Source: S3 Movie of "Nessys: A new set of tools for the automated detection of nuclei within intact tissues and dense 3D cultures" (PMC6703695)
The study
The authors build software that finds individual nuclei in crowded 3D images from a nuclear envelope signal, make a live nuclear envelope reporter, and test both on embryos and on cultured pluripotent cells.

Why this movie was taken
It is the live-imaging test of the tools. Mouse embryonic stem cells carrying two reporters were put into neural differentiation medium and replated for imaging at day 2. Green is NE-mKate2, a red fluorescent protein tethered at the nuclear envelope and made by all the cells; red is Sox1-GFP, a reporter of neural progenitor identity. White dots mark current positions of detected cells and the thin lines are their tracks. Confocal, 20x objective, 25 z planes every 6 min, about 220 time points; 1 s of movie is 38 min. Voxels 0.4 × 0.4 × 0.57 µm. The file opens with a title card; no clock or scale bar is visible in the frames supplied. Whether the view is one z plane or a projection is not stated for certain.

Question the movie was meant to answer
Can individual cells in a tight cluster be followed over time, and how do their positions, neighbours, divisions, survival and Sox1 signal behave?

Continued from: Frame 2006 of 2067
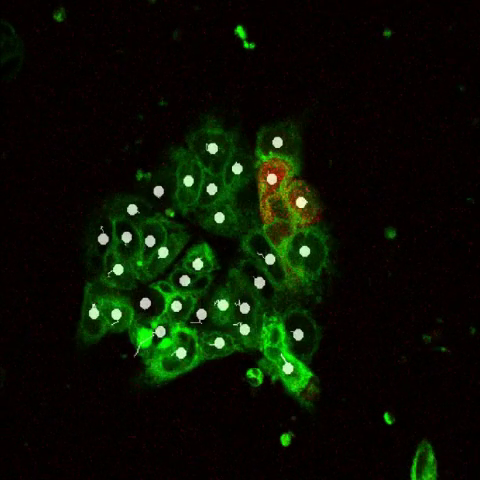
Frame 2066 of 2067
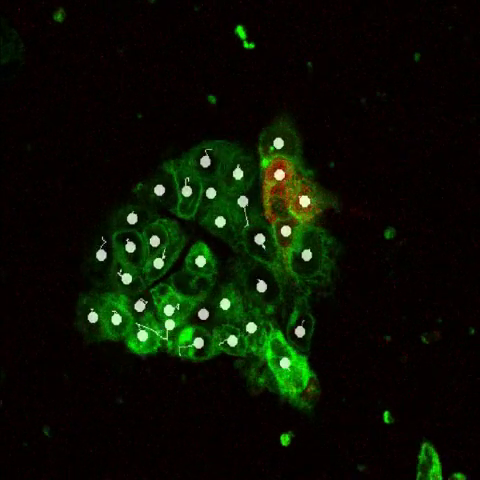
The colony ends the movie with its Sox1-positive cells still clustered on the right flank. Sox1-GFP stays strongest in the upper cell and fills its neighbours without rising further, while the rest of the colony stays essentially negative. Having built up over about 14 hours, this fits gradual, local neural commitment. Shared ancestry is plausible, since the first bright cell here probably divided into two positive daughters, but neighbours responding alike is not excluded; the tracks do not settle which.

At the lower left, the dead cell's bright remains shrink while its partner withdraws its spread edge, first becoming lens-shaped. By the end, a rounded, grainy cell sits near the remains, and one intense body lies against the partner's nucleus. The partner may be engulfing a fragment; its division is less likely, since no mitotic rounding is seen and the connecting tracks jump. Many rims change at the same late step, so a focal shift may contribute, including to the abrupt narrowing of the dim cell beside the emigrant.

A central cell enlarges around a dark, lobed interior and loses its mark; mitosis is possible, but its outcome is not filmed.

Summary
Mouse ES cells in neural medium behave here as a cohesive but restless colony, in which adhesion, traction, division, death and fate change run together. Times are approximate, from the first image. Over the first 3 h, looser cells are drawn into a colony of about twenty visible nuclei. Cells divide throughout: central divisions appear at 3 to 5 h, further ones between 7 and 15 h, and the most complete mitosis near 16.5 h, with its nuclear rim lost and two daughters formed. From 9 to 16 h, edge cells extend, leave, retract or return, probably through actomyosin tension and contact adhesion. Cells also die: an isolated round cell fragments near 16 h, a Sox1-positive cell is probably lost near 19 h, and a member of the bright lower-left pair collapses near 20.5 h. Sox1-GFP is absent at first. It appears faintly in one right-flank cell near 7 h, which probably divides at about 8.5 h into two positive daughters, and then builds up several-fold over the remaining 12 h, interrupted only when the positive cell is lost. NE-mKate2 does not brighten to match, and most other cells remain negative, fitting gradual, local neural commitment within a still-dividing population.

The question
The movie answers partly. Individual cells can be followed where nuclear rims are distinct, and central cells often keep neighbours for hours while edge cells exchange them. Divisions are clearest at frames 1421 and 1636; death is clearest at 1561, with fragments still present at 1636, and at 2006. Frames 781, 1061, 1421 and 1751 show Sox1-GFP rising steadily on the right flank; only the last step, near 20 h, may be exaggerated by a focal shift. Lineage is less secure: tracks jump, vanish, duplicate nuclei and briefly follow debris (1261), and the highlighted cell's parentage was never resolved before its loss (1751). Marked nuclei mostly number 30 to 35 throughout, despite about a dozen probable divisions, so deaths, departures, missed nuclei or false divisions must offset them. Whether all Sox1-positive cells share an ancestor remains unanswered.

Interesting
1. Sox1-positive cells adjoin one another on a flank that had compacted. Shared ancestry is a strong candidate: two early positive cells were probably sisters, and in tracked ES cells under retinoic acid, SOX1-positive cells usually form related sub-branches that most likely trace to a common ancestor [PMC11385471]. Local Notch or FGF signalling, or mechanics, could contribute. The clustering is fairly certain in this one colony; its cause is not. Multicolour clonal labelling with Sox1-GFP imaging, then altered contact tension or signalling across many colonies, would separate these.

2. The isolated round cell lost its neighbour and died, while the emigrant survived by rejoining the colony. Contact may support survival, but a lower-left cell also died while touching its partner, so confidence is low. Plating cells singly or in pairs on adhesive micropatterns, with a live caspase reporter and E-cadherin blockade, would test it.

3. In mitosis, reporter-bearing membrane lines the cell edge around a cleared interior (seen in the minutes before frame 1636). Envelope proteins are known to redistribute through the ER during mitosis [PMC3501164], so this is probably ER excluded from the spindle. I am moderately sure. Adding chromatin, tubulin and ER markers would test this; it could also give the tracker a cue for linking mothers to daughters.

